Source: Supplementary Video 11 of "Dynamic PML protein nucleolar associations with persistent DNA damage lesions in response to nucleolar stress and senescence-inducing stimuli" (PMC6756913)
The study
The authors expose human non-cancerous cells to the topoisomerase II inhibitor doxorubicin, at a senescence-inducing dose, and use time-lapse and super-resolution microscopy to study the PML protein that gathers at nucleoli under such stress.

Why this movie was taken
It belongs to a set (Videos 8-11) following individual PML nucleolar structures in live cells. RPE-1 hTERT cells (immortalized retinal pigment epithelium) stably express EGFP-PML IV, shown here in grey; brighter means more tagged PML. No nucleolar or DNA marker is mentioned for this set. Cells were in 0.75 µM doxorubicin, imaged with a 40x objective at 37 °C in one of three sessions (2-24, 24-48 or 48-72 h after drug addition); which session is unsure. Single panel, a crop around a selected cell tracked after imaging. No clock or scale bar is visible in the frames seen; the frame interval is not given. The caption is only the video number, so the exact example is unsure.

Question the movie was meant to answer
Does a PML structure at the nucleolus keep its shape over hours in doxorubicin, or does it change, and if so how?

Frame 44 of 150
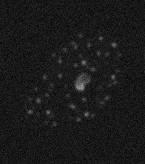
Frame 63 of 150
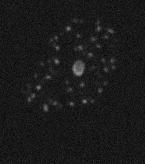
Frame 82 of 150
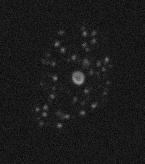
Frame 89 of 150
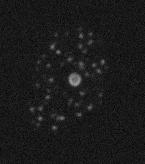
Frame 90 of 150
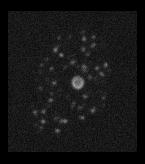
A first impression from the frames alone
The dense pole stays on the outline while the coat becomes a ring, which argues for real closure over an end-on view of the original cup. Seen: the brightest part of the cup is its closed end. During the bean, oval and early ring stages (about 39-82) that dense part stays at the edge of the outline, and the ring centre is dimmer. If the starting cup had simply tipped until viewed down its mouth, the dense bottom should have moved toward the middle of the ring. By eye on the close-ups, the ring (roughly 70 close-up pixels) is also narrower than the first mouth (roughly 80), whereas pure tilt leaves the width along the tilt axis unchanged. Inference: the mouth really narrowed and was covered. The notes left the tilt explanation open without using these two tests. Focus and compression limit them, and a cup that narrowed first and tilted later is not fully excluded.

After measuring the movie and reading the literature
Open PML cup rounds into a closed-looking ring
In one cell, a cup of tagged PML protein narrows without shortening and then rounds into a ring, which tipping a rigid round cup does not reproduce but turning a flattened one could; the paper already shows what looks like this same cell as a fork-to-circle change.

In doxorubicin, PML coats the nucleolus as a cap, an open funnel ('fork') or a closed shell ('circle'). Here one funnel with a bright closed end becomes a ring. The first reader argued that the bright end stays on the outline and the mouth narrows, so the mouth truly closes.

The claim cannot be settled in this movie: there is no z-stack or nucleolar marker, and one test came out against it. A rigid flattened cup that rolls and tips matches length, width and brightness asymmetry at both the oval and ring stages.

What is seen is partly as described. The bright side keeps its direction and no central spot appears as the ring forms, but about 60% of its contrast is lost between frames 60 and 67. Focus also slips in frames 61-68; spot compactness falls from 0.0474 to 0.0423. It recovers by frame 69 while the ring remains, and blurring earlier frames lowers the contrast without shortening the coat.

The pole test is weak, because simulated cups tipped 60-80 degrees still show an edge crescent. The order of size changes is more useful. The minor axis falls from 14.8 to 12.2 pixels while length stays near 20, then recovers to 14 as length falls to 15-16. The width dip holds at five of five thresholds; constant length holds only at fixed ones. A rigid round cup fits the oval poorly in three of three imaging models. So the simple end-on view of a round cup is unlikely, while a rolling flattened funnel stays possible.

Video 9, the only other opened movie able to test this, runs in reverse: an even circle narrows to a bean and reopens as a fork with a bright closed end. The other four cannot test it.

I favour real constriction and rounding, at about 0.75. Closure on all sides and the mechanism are inferred.

The result is not new. Figure 4C shows what by eye is this same cell as 'fork to circle', Figure 4E counts such events, and the text, with SIM of other cells, says circles and forks are not one structure seen from different angles. Figures 1, 2 and Supplementary Figure 7 add fixed-cell categories and washout events, not this test. A 2024 follow-up repeats the scheme. What is left is a modest measurement on the tracked cell and an unremarked narrow intermediate in two of two cells. Z-stacks with a nucleolar marker would decide it.

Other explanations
1. Rigid flattened funnel that rolls and tips, or narrowing followed by tilt: 0.18. For: flattened cups fit both stages on three numbers. Against: requires coordinated rolls; does not account for the notch (by eye); SIM shows real balloons; only start, oval and ring were fitted, not the path.
2. Tilt of a rigid round cup: 0.04. For: simulated edge crescent and hollow end-on sections; the ring stage alone is fitted moderately (1.3-1.5 in two models). Against: oval stage mismatch 2.2-2.7.
3. Focus or exposure artefact: 0.03. For: measured focus loss in frames 61-68, coincident with pole loss; blur alone can lower pole contrast. Against: focus recovers by 69 and the ring stays; blur does not shorten the coat; narrowing precedes the focus loss.

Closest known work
PMC6756913 (source, opened in passages): nearest. Same fork-to-circle event, apparently the same cell, and SIM in other cells that rejects the viewing-angle reading in general. Left as new: only the measured pole and width sequence of this cell. PMC11466457 (opened in passages): bowls 'can protrude into PML funnels or transform into PML balloons, wrapping the whole nucleolus'; no pole or width tracking in the passages read. PMC5708645 (search hit, not opened): nucleolar sub-compartment motion during rRNA synthesis inhibition; no PML coat in its abstract opening.

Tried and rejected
Pole at edge as decisive: rejected. Width sequence as decisive against all rigid bodies: rejected after simulating flattened cups; it speaks only against round ones. Net narrowing of the outline: threshold-dependent. Constant volume (L times W squared, 2,894 to 3,061 at threshold 25): -/+ larger changes at other thresholds, 2,208 to 2,666 at 35. My first statement that focus was steady: wrong at single-frame level, corrected by a check. Bleaching as cause of the dip: rejected. Simulations assume Gaussian blur and simple defocus, and fit three summary numbers, not images.

